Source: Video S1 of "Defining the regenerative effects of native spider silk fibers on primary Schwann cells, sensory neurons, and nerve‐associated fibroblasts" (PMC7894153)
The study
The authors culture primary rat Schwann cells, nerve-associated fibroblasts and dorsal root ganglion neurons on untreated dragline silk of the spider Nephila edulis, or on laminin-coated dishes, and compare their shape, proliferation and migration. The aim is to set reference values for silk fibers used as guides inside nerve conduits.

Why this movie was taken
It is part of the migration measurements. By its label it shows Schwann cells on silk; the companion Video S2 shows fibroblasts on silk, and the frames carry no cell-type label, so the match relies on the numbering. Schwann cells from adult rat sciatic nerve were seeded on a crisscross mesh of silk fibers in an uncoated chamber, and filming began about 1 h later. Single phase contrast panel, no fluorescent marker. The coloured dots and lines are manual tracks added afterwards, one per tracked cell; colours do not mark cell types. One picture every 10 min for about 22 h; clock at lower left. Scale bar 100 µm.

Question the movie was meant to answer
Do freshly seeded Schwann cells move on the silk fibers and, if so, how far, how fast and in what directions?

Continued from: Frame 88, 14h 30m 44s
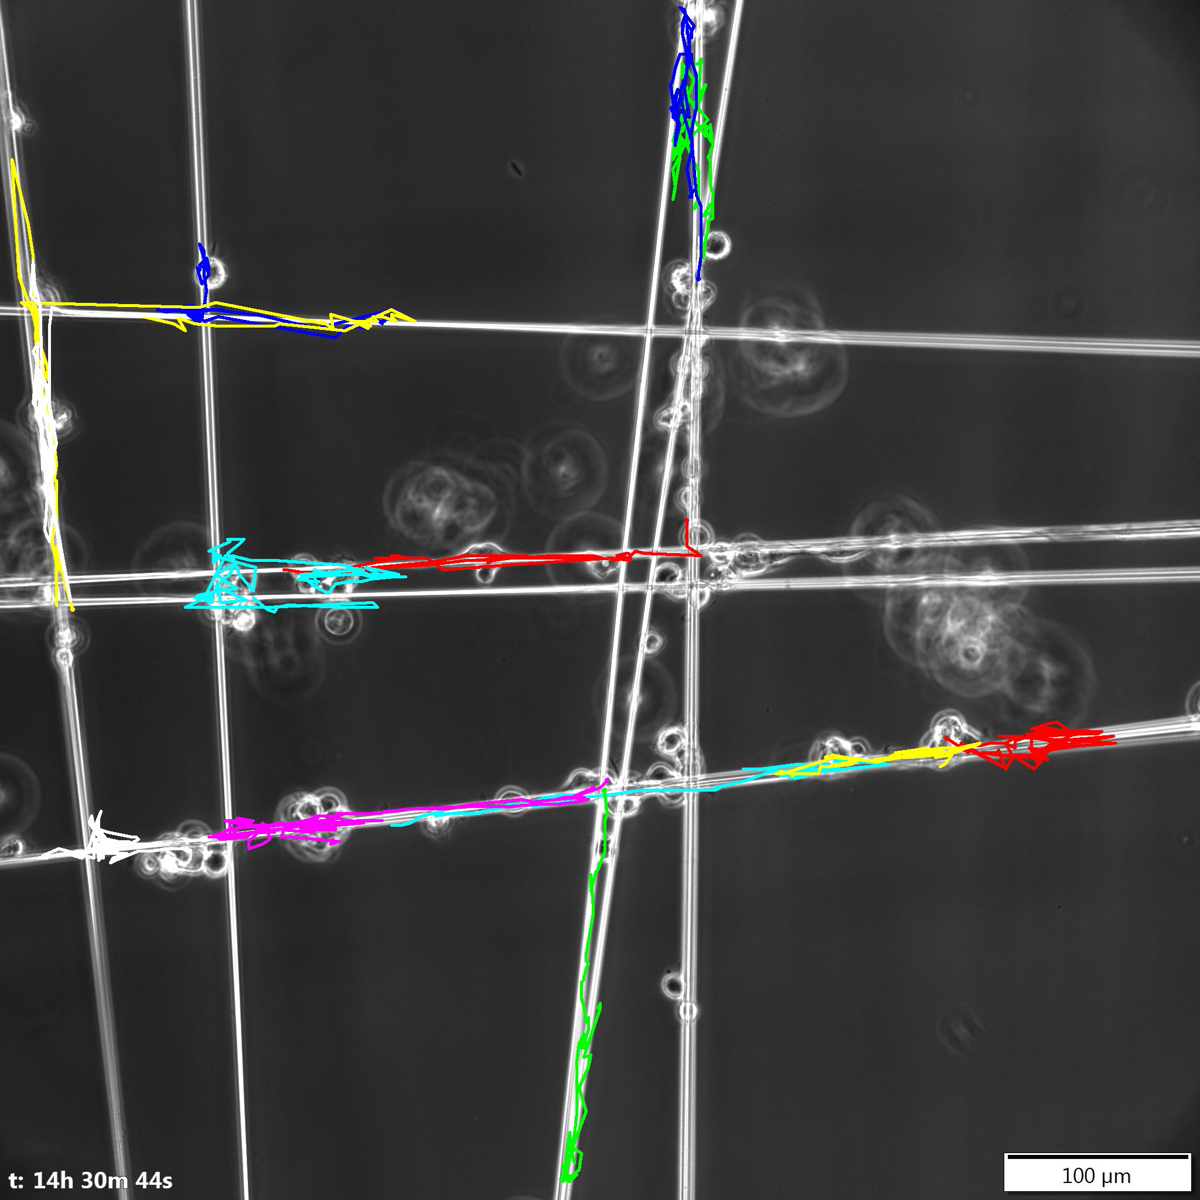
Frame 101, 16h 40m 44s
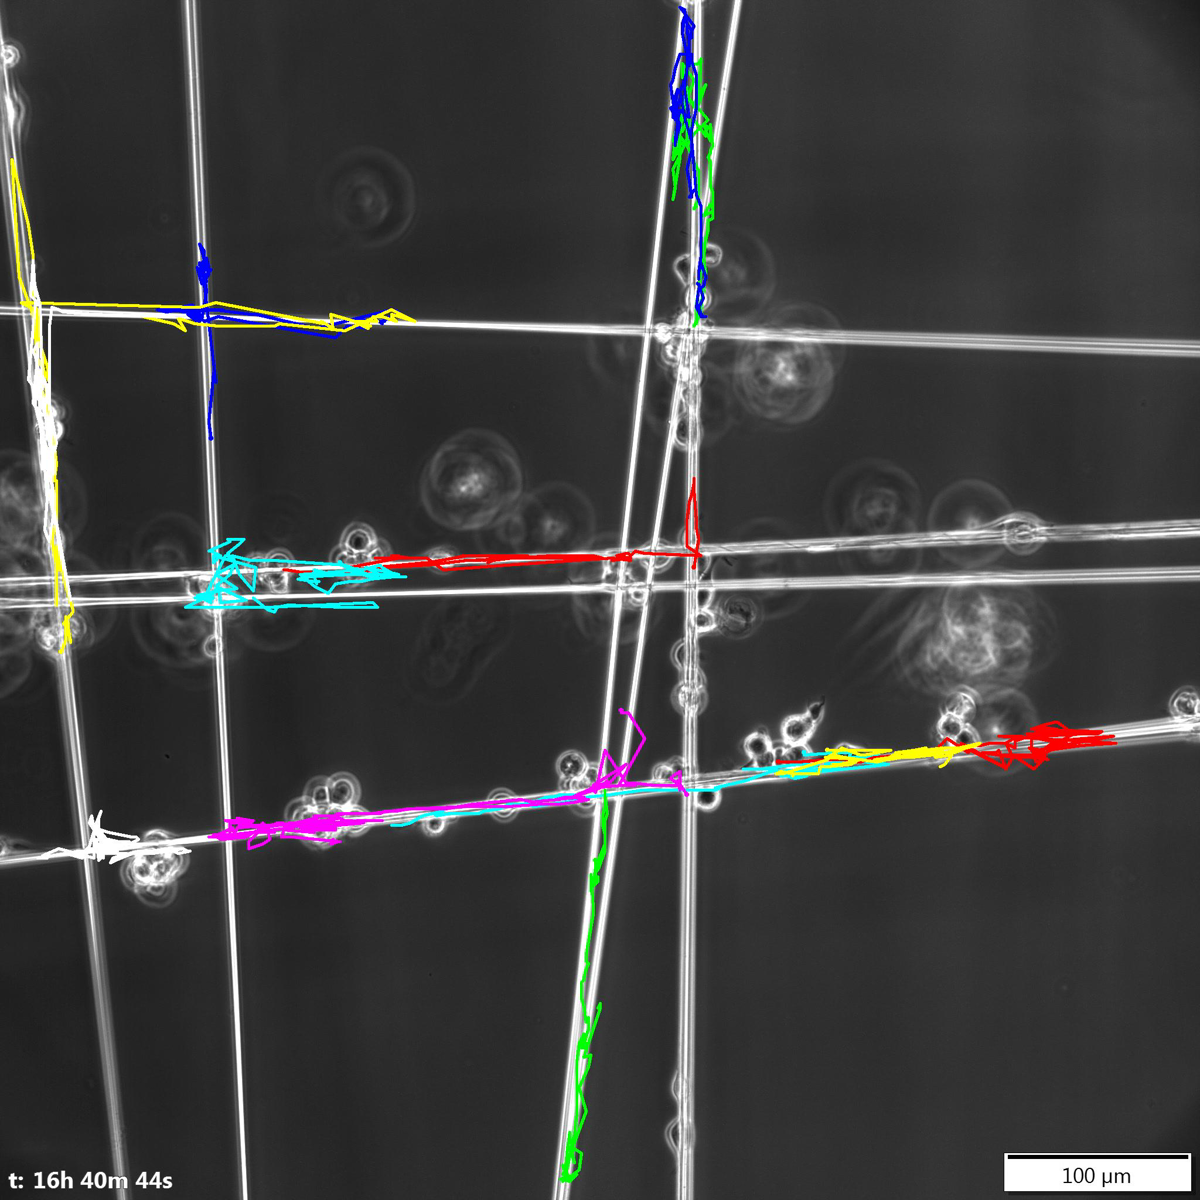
Schwann cells now leave the junction where they had gathered, so crossings hold them only temporarily. The stretched cluster at the middle strand and right vertical fiber first rounds up, then breaks apart. By 15h10 round cells lie outward along the middle strand, and one is probably about 180 µm beyond the junction by 16h40. The middle-strand lead cell climbs another 20 µm or so up the vertical fiber, then returns to the crossing, again reversing polarity. At the upper right, both tracked cells slide 20 to 35 µm inward to their crossing by about 16h, then back away again.

Grip can also fail outright. The round cell that had paused for hours at the upper left disappears from its fiber between 15h40 and 15h50, as a defocused body appears nearby; it probably detached. Its track runs on for about 95 µm along fiber that carries no cell, so that path is not crawling.

Grip and cohesion still diverge elsewhere. On the lower vertical fiber, a pair travels some 60 µm outward, ending as lower, longer profiles, while the lower left row contracts into a ball. Two defocused clumps also become rounder, consistent with cohesion acting without visible silk contact.

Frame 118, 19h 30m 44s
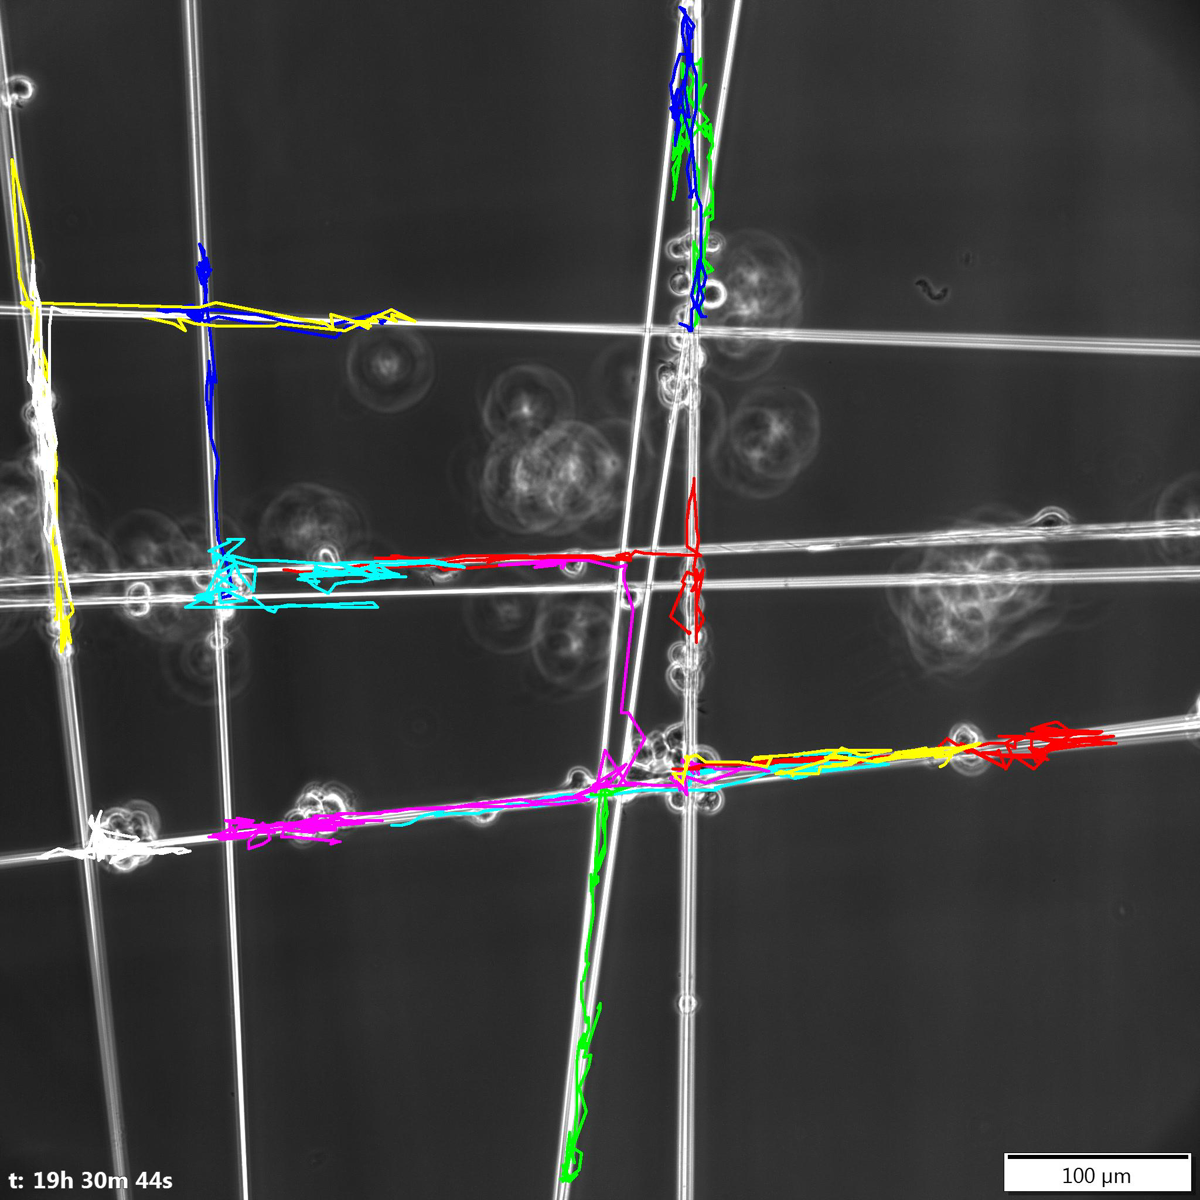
Schwann cells keep dispersing from some junctions while rebuilding groups at others. Round cells on the lower strand slide inward and by about 18h30 gather at the right vertical fiber, where they pile into a compact cluster that ends up inward of it. One tracked cell shows about 55 µm of this. Pull along the silk probably delivers the cells, and cohesion packs them once they meet.

The tracked cell from the lower left row appears to leave that same junction, covering some 80 µm up the slanted strand by 17h10, then about 70 µm inward along the middle strand by 18h10. Other cells already occupied the upper junction, and one 10 min step covers about 55 µm, so a tracking swap could explain the fast climb. The middle-strand lead cell travels about 45 µm down the vertical fiber, backs up and descends again, so its polarity remains unstable.

On the lower vertical fiber only one of the two low cells remains in view by 17h; it probably rounds up and climbs about 50 µm inward by 17h10, then shifts only some 20 µm for two hours. Above the middle strands, a defocused clump enlarges, probably by cohesion between drifting cells.

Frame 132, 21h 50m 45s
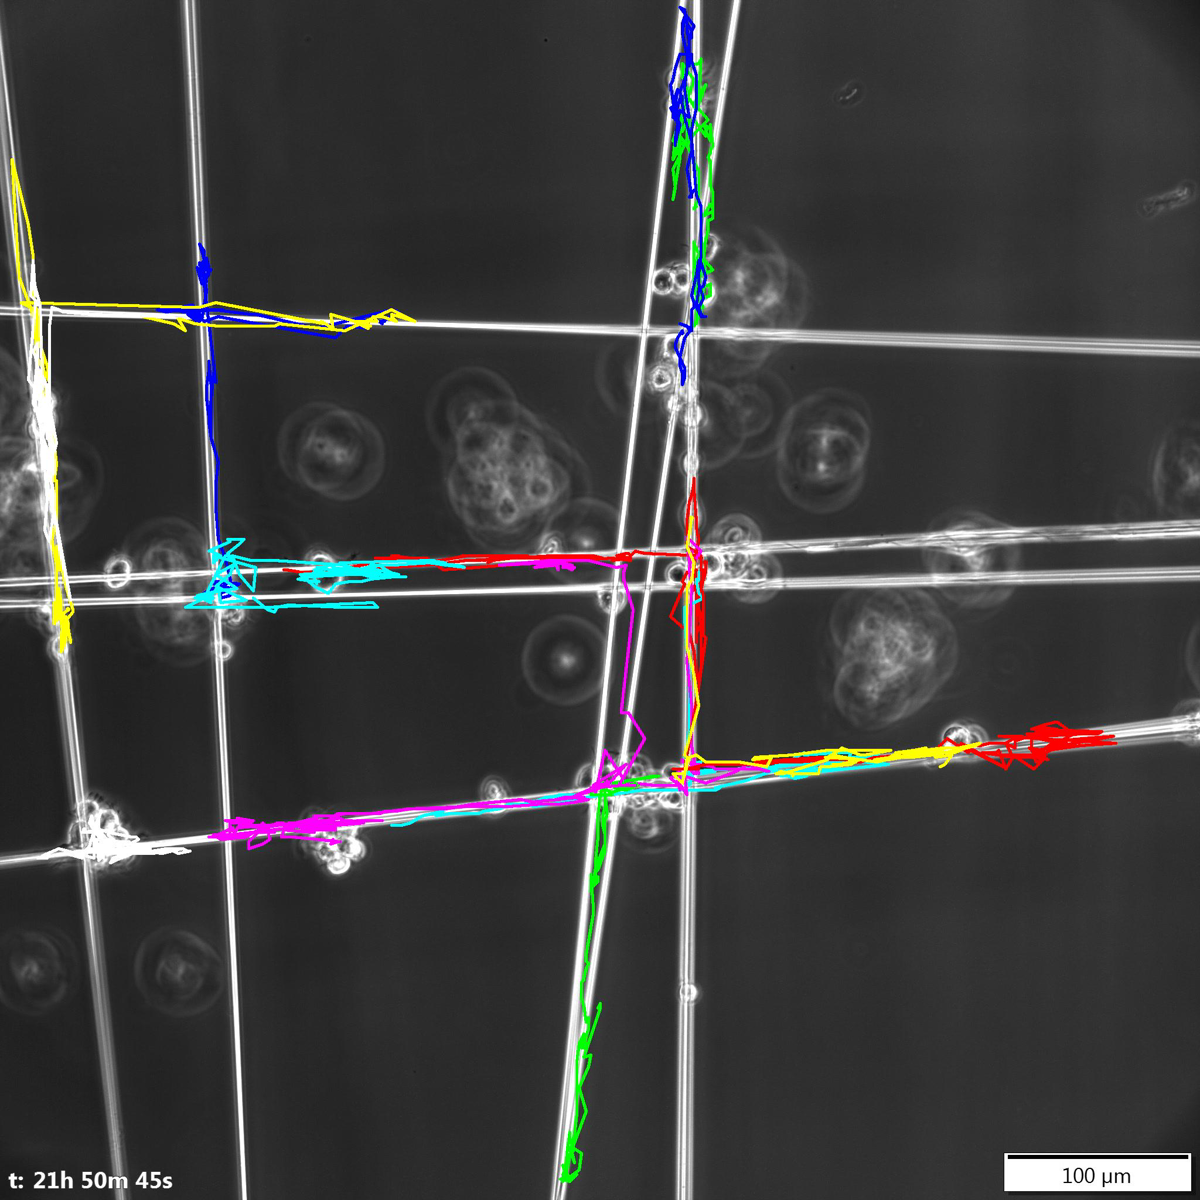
Schwann cells that had packed at the lower junction now leave it together, so even a compact cluster there is temporary. From about 19h50 part of it strings out up the right vertical fiber as a row of touching round cells. One track rises about 65 µm by 20h20, then more slowly, and the group gathers at the middle-strand junction, lying just outward of it by 21h30. Shared traction and cell-cell adhesion probably move it. The middle-strand lead cell descends to meet the row, then returns upward with it, so contact may help redirect a cell.

The remaining cells round up below the lower strand, and the tracked cell from the slanted strands moves about 30 µm to join them. One upper right cell slides some 30 µm inward past its crossing, while the lone cell on the lower vertical fiber hardly moves.

Near the end, these cells remain motile on bare silk, but mostly round, bursty and reversible. Defocused clumps, one shifting about 45 µm, probably drift without grip, a reason to read tracks cautiously.

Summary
Schwann cells on bare silk appear to balance grip on the fiber against adhesion to one another. Integrin contacts and actomyosin pull probably supply the traction, though neither is labelled. At 42s many cells are round and clumped at crossings, while some already taper along the silk. Over the first 2h30 clumps loosen and tear, cells spread along the strands, and some of these spindles round up again. By 8h10 round cells predominate, yet many still travel in bursts, pause, reverse and regroup. Crossings repeatedly collect and release them: cells converge on the lower junction by 13h30, and others gather at the middle-strand junction around 14h and leave by 16h40. From about 19h50, part of a packed cluster moves up the right vertical fiber as a row. Meanwhile defocused rounded clumps become more prominent, probably cells without grip, and one tracked cell vanishes from its fiber after 15h40. At 21h50 the silk carries scattered round cells and compact clusters, with few spindles and no aligned column like those of regenerating nerve.

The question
The movie answers partly. Freshly seeded cells do move on silk, within the first half hour of filming. The lower-strand lead track lies about 240 µm from its start by 7h, roughly 0.6 µm/min, though it may change cells at a crowded crossing; other tracks reach 100 to 200 µm, while some stay within tens of µm. Related work reports Schwann cell velocities on the order of 1 mm per day on spider silks (PMC11468126), which is similar. Steady runs reach 1 to 2.5 µm/min, and faster steps are doubtful as crawling. Paths follow fibers in both directions, with turns at crossings (13h30, 21h50). Active speed is blurred by drift of loose clumps at up to 2 µm/min, group transport and fiber shifts of 10 to 20 µm in the first hours. Several tracks also jump 60 to 110 µm in 10 min or continue along fiber with no cell on it. Cell identity is unconfirmed, and one field cannot give a reference value.

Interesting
First, many cells travel while round. They may pull through small, short-lived adhesions, or partly slide; I am confident of the shape, not the mechanism. Actin and adhesion reporters, integrin or myosin inhibition, and comparison with fixed cells or beads on silk would separate these.

Second, tapered cells become scarce after the first hours while defocused clumps enlarge. Weak adhesion to bare silk is possible, but in the companion movie several sparser cells, fibroblasts by its label, are still long spindles on uncoated silk after nearly 22 h. Silk alone therefore does not prevent spreading; cell type, crowding, illumination stress, cell death or poor recovery after seeding could explain the difference. I am fairly confident of the trend in this field. Sparse seeding, laminin-coated silk, reduced light exposure, viability dyes and S100 or p75 staining would test it.

Third, crossings gather cells, and meetings sometimes precede reversals, as when the middle-strand lead cell met the rising row after 19h50. Extra silk surface or cell contact could reset polarity; this is tentative, because cells also reverse alone. In culture, Schwann cells normally repel one another on contact through Slit2/3 presented by N-cadherin, and blocking that repulsion leaves tight, nonmigratory clusters; fibroblast contact also induces clustering (PMC11052573). Sparse seeding on single and crossed fibers, with Slit-Robo and N-cadherin perturbed separately, would tell geometry, adhesion and repulsion apart.

